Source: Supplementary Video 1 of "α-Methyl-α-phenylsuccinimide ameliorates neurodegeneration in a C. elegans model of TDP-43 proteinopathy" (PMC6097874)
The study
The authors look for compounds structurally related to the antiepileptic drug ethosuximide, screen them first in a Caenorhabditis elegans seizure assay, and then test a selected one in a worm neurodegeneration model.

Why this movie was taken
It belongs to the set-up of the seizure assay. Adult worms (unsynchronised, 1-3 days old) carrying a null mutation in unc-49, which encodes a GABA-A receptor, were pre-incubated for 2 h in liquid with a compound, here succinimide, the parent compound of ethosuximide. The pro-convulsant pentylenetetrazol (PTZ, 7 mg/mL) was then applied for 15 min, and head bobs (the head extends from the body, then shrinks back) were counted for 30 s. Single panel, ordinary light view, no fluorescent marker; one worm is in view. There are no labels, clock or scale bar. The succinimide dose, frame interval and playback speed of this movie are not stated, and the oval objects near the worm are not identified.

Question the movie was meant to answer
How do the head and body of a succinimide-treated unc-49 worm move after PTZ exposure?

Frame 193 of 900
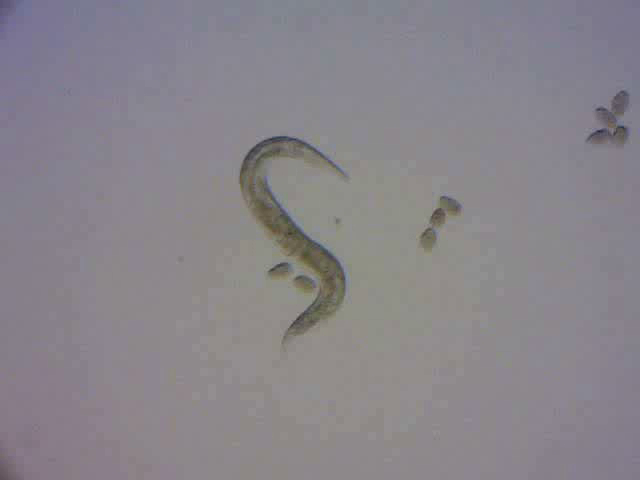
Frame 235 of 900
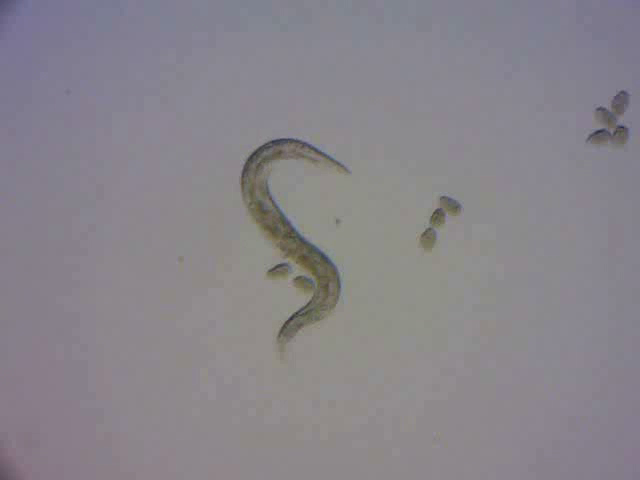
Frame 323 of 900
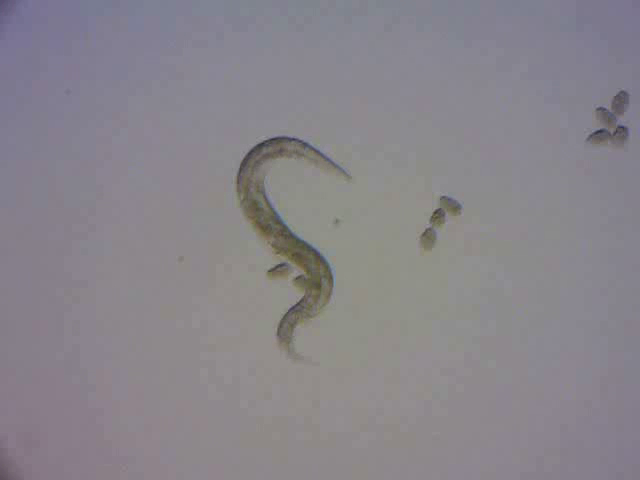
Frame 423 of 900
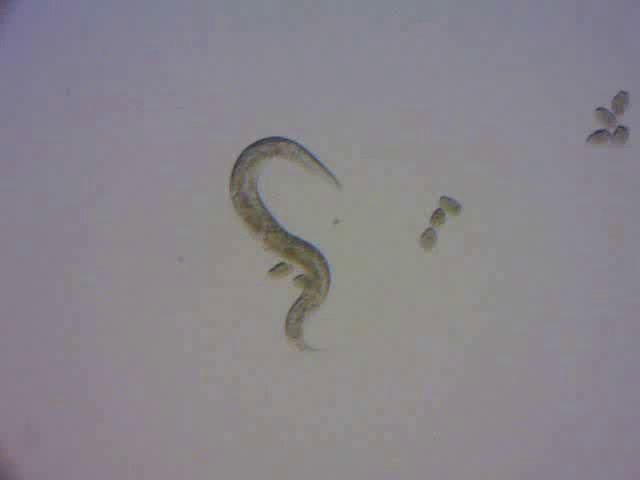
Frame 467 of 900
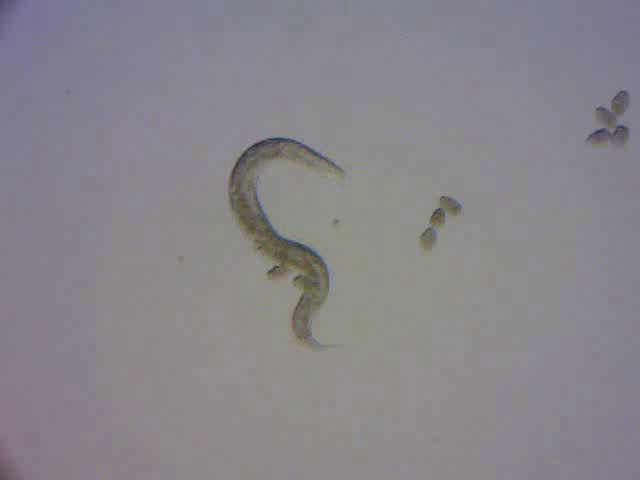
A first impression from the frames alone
A small, fast axial nose rhythm continues through very different neck postures. From frame-by-frame following in the notes, the nose extends and retracts by about a tenth of a body width, mostly every 16-18 frames. It does so while the neck is hooked inward, straight and bent the opposite way. Timing that survives a full posture reversal suggests a head generator separate from the slow bending circuit. The contact sheets sample too sparsely to show the rhythm themselves. It could be weak PTZ head bobs, foraging flexion, or the nose moved by pharyngeal pumping. If the 900 frames span the 30 s counting window (a guess), the rate would be near 2 per second. The spacing is so regular that a video-encoding period must also be excluded.

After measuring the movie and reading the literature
The nose rhythm is the seizure being counted
In this one worm the nose really does push out and pull back about every 16 frames, and this is almost certainly the drug-induced "head bob" seizure that the movie was made to show.

First, what could not be tested: there is one succinimide worm, none without PTZ, no stated frame rate and no neural signal. Cause is therefore inferred.

Worms lacking the UNC-49 GABA-A receptor answer PTZ with repeated head bobs, in which the head extends from the body and shrinks back. The first reader saw a small fast nose rhythm through several neck postures and asked what it was.

The rhythm is real. The nose moves along its axis with a main period of 16.5 frames while eggs and a speck stay still to about 0.1 pixel. Its spectral peak exceeds all 2000 noise surrogates. The video is refreshed every 12 frames, but nose peaks fall at all phases of that cycle. I count 56 peaks in 900 frames, or 51-59 for most thresholds and 46-47 at the strictest. From frame 120 on the mean period stays between 14.7 and 17.0 frames through hooked, straight and reversed necks, and one bob can be seen directly.

Several measurements go against the reader's wording. Motion is often partly sideways (correlation up to 0.92), and once that is removed a 16-frame axial peak remains in only one of five windows. The trunk shares the rhythm: 150 pixels behind the tip it slides with a gain of about 0.6 to frame 480, 0.22 and lagging to 620, and then hardly at all. A separate head generator is thus compatible with the data but not shown.

The explanation is the assay. The paper captions this movie as convulsions with inactive succinimide, and its Figure S1 shows every succinimide worm seizing, with about 52 bobs per 30 s. My count agrees if the clip lasts 30 s, which is inferred. In the ethosuximide rescue movie the trunk ratio is 0.51 against 13.19 here, and the nose ratio of 1.75 is within noise (p=0.09), although an injected oscillation was recovered. Two cautions: a weak nose rhythm there is not excluded, and peak counting alone would still give 36-38 peaks at 1 pixel because that worm swims.

A companion assay paper defines a bob as extension and retraction of the anterior pharyngeal region along the body axis. The finding is thus a correct sighting of the published seizure, and one of the reader's own three suggestions. What I did not meet in the passages read is the fading of trunk motion while bobs continue, in one worm, which passive mechanics could explain. Period doubling was tested and not supported.

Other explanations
1) Video-encoding or stage artefact, about 1%: refresh is at 12 frames not 16.5, eggs still to about 0.1 px. 2) Pharyngeal pumping as main cause, about 1%: trunk sliding to frame 480 argues against it, but the grinder is not resolved, so after frame 620, when the trunk is still, it is not excluded directly. 3) Ordinary foraging flexion as main cause, about 3%: sideways motion does accompany most windows and the axial residual is inconsistent, which favours this rival; frames 620-740, with axial amplitude above lateral and no correlation, and the paper's label go against it. 4) Alternating strong and weak bobs (period doubling), suggested by a 30-frame lateral peak: 1:2 phase locking in 1 of 12 tests at p=0.038, about what chance gives; not supported.

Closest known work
Source PMC6097874 (opened, passages): same movie, behaviour and comparable count. PMC6200019 (opened, passages): nearest independent paper; same unc-49/PTZ liquid assay, bob defined as 'extension and retraction of the anterior pharyngeal region ... along the anterior-posterior axis', paralysed posterior, succinimide not protective. What differs: the passages read give no bob timing through a posture change and no trunk sliding with the bobs. PMC11296113 (opened, passages): head-bobbing convulsions per 30 s in unc-49 deletion worms. PMC7930185 (opened, passages): seizure-like convulsions after laser lesions, said in its title to have multiple origins; the passages read give no head-bob period. Left as new: only the one-worm detail that trunk sliding fades after frame 480 while nose bobs continue.

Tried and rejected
12-frame encoding period; stage shake; nose-only motion; a consistent purely axial oscillator; 1:2 period doubling; peak count as a sole discriminator between movies (fails: 36-38 peaks in the ethosuximide nose at 1 px); my own first claim that the trunk stopped at frame 480 (corrected with complex gain). Integer-pixel mask tracking of the tip was too coarse and was replaced.

